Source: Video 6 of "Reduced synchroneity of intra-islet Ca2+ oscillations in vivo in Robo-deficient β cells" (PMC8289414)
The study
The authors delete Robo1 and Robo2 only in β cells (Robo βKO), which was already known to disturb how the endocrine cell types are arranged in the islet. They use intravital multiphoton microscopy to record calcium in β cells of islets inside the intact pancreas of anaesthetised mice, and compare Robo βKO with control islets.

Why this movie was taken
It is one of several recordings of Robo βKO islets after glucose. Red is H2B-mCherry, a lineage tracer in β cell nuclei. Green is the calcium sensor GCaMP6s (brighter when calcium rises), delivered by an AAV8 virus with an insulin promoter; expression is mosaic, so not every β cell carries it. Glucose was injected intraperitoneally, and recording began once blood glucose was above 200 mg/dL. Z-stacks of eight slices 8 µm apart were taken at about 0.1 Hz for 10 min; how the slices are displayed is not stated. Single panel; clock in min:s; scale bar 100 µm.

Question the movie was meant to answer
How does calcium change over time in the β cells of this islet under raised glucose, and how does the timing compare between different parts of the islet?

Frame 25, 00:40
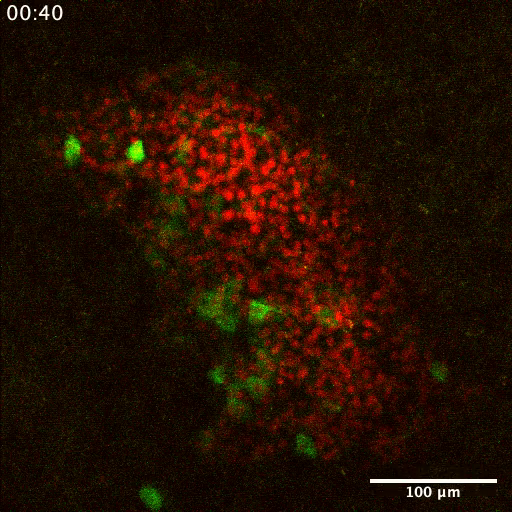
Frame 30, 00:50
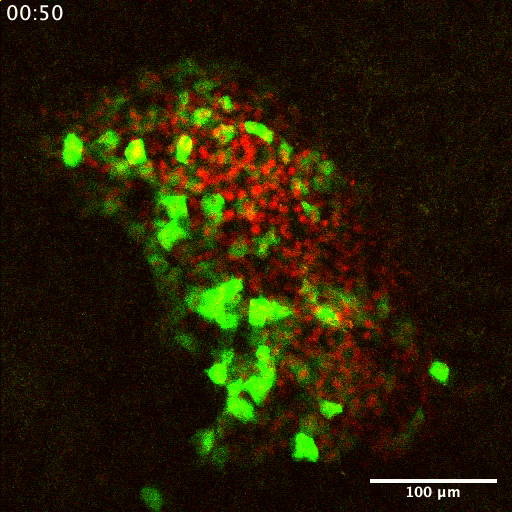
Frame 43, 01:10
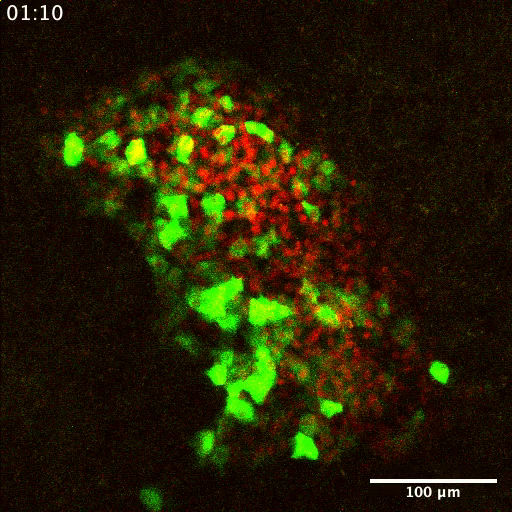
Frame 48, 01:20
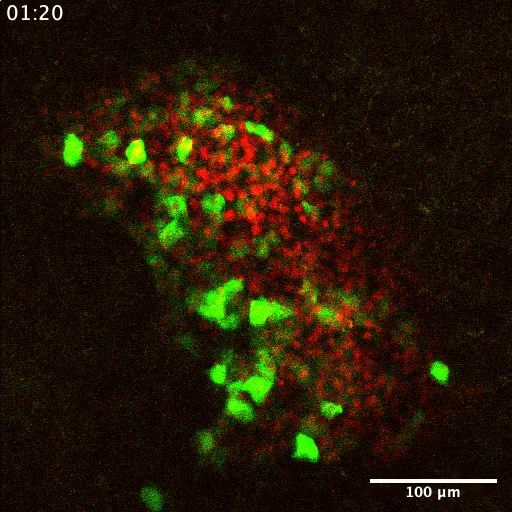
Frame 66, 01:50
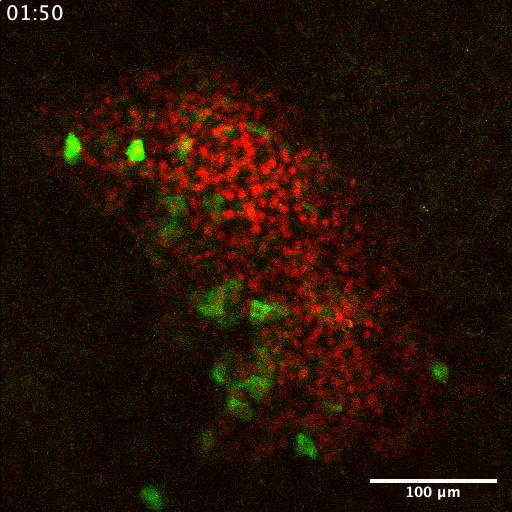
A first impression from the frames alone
Phase shift inside one cluster: the lower lobe turns on first and off first, while the upper arm turns on and off later. Seen: the lower lobe brightens early at 00:40, 02:30, 04:30 and 09:50. On shutdown (01:20, 03:20, 05:20, 07:10, 08:40) the same lobe and margins dim while the upper arm and core stay full. The upper arm is the brighter part in silent phases (01:50, 02:10), so it probably carries more sensor, yet it does not rise first. High expression therefore does not easily explain the early lobe, although saturation can explain part of the arm's late fall. Inference: the cells of one cluster run similar burst durations with a short phase offset, as expected if activity enters at the lobe and shutdown follows the same order. This differs from the lower-end cells, which start late and stop first.

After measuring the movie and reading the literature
Cell cluster's early lobe: start real, stop not
In one small group of insulin cells, a dim lower cell brightens a few seconds before the tip of the upper arm in four of five calcium bursts, but its apparent early stop is mostly or wholly produced by the brighter cells being off the top of the display scale.

When glucose is high, coupled beta cells fire calcium bursts together, and each burst crosses the islet as a wave. The first reader saw, inside one cluster, a lower lobe that starts first and stops first, and read it as one burst shape shifted in time. The start holds in most bursts. The stop does not.

One test is missing. The movie does not say which slice shows each cell, and a stack takes up to 10 s, so a cell scanned late looks early. I cannot check this directly.

What is seen: the lobe is a single dim cell. It brightens before the arm's tip in four of five bursts, and again at the last, partial onset; one burst shows no lead. At 150 s it is 66% up while the tip is 10% up. The mean lead is 3.8 s over the tip and 2.1 s over the mid-arm. An inner part beside the arm rises with the lobe, so 'lobe versus arm' is too simple. The lobe has less resting fluorescence than the arm, so stronger sensor expression does not explain its lead.

On shutdown, cell centres show the lobe falling 5-17 s before the rest of the cluster in all five bursts. But those brighter centres sit at the display ceiling through the plateau. At unsaturated rims the lobe falls first in two of five bursts against the tip, two of five against the core and none of five against the mid-arm. Scaling the lobe's own time course to each cell and clipping it reproduces 76-94% of the apparent lag. So clipping explains most of the early stop. A core delay of a few seconds remains possible.

Slice timing would move rise and fall together. For the mid-arm they move in opposite directions; for the tip the difference is only suggestive. Against me, in this islet's other unclipped neighbours start and stop order agree in 10 of 11 pairs, which a wave or slice timing would both give. I put slice timing at about 20%.

Local start order repeats in another synchronous knockout islet (28 of 35 pairs) but not in the control (16 of 35). Two islets say nothing about Robo.

The paper measures whole-islet phase lag, finds synchronous knockouts like controls, plots about one-sample onset offsets in this islet, and removed saturated areas. Light-sheet work already separates cells that start first from cells that start and stop first. What remains is one local example of a known activation order; entry point and mechanism are untested. A single unsaturated plane at 1 Hz or faster would settle it.

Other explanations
(a) Slice acquisition time, about 20%: eight slices fill most of each interval, so a cell scanned later looks earlier. For: offsets of 2-7 s fit in one stack; rise and fall order agree in 10 of 11 unclipped pairs in this islet. Against: it must shift rise and fall equally, but midarm minus lobe is +2.1 s on rise and -4.4 s on fall (paired p=0.00009); for the tip +3.8 and -0.8 s, only suggestive (p=0.064). Published slice maps show the cluster area together across z5-z8, too coarse for single cells. (b) More sensor in the lobe: rejected, its trough is lower (36 against about 50-60 in the arm). (c) Drift or focus: unlikely; slow and small. (d) Neighbour light in rim pixels: possible, mostly for the midarm, next to a dim early-falling cell; the tip's free edge is safer. (e) A true 5-10 s early fall of the lobe against the arm: not supported by rims. (f) Sensor kinetics or buffering: could explain the reversed midarm fall or the small core residual; not tested.

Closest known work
PMC11820133 (passages opened) is nearest: light-sheet imaging of isolated islets above 2 Hz. It defines early-phase cells that depolarise and repolarise first, mostly at the periphery, shows the wave axis can rotate, and analyses separately cells that only depolarise first. Same: early starters, and starting first distinguished from stopping first. Differs: ex vivo, fast, per cell, not Robo knockout. Left as new: only this one local example in vivo. PMC8289414 (opened): source, whole-islet phase lag. PMC9506623 (search abstract only): first responders in first-phase calcium. PMC8988149 (abstract only): activation and deactivation of beta cells in slices. PMC13124488 (abstract only): review of first-responder, hub and leader cells.

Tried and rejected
Timing in cell centres (clipped; false fall order of 5-19 s). First crop missed the arm. Five-fold gain on the lobe trace (11-23 s delay) was not matched to each cell; replaced by the matched test. The first matched fit, using all unclipped samples, gave fall lags of -1.7 to +2.5 s from the lobe rim, against my reading, because onset samples bias it. The matched test assumes each cell is proportional to the lobe on the fall, so it could absorb a small true lag; the rims are the independent check. Core-rim fit is weak (r=0.74; share 55%). First video 1 tile analysis left two tiles and failed. Tile-pair counts withdrawn in favour of spot counts.

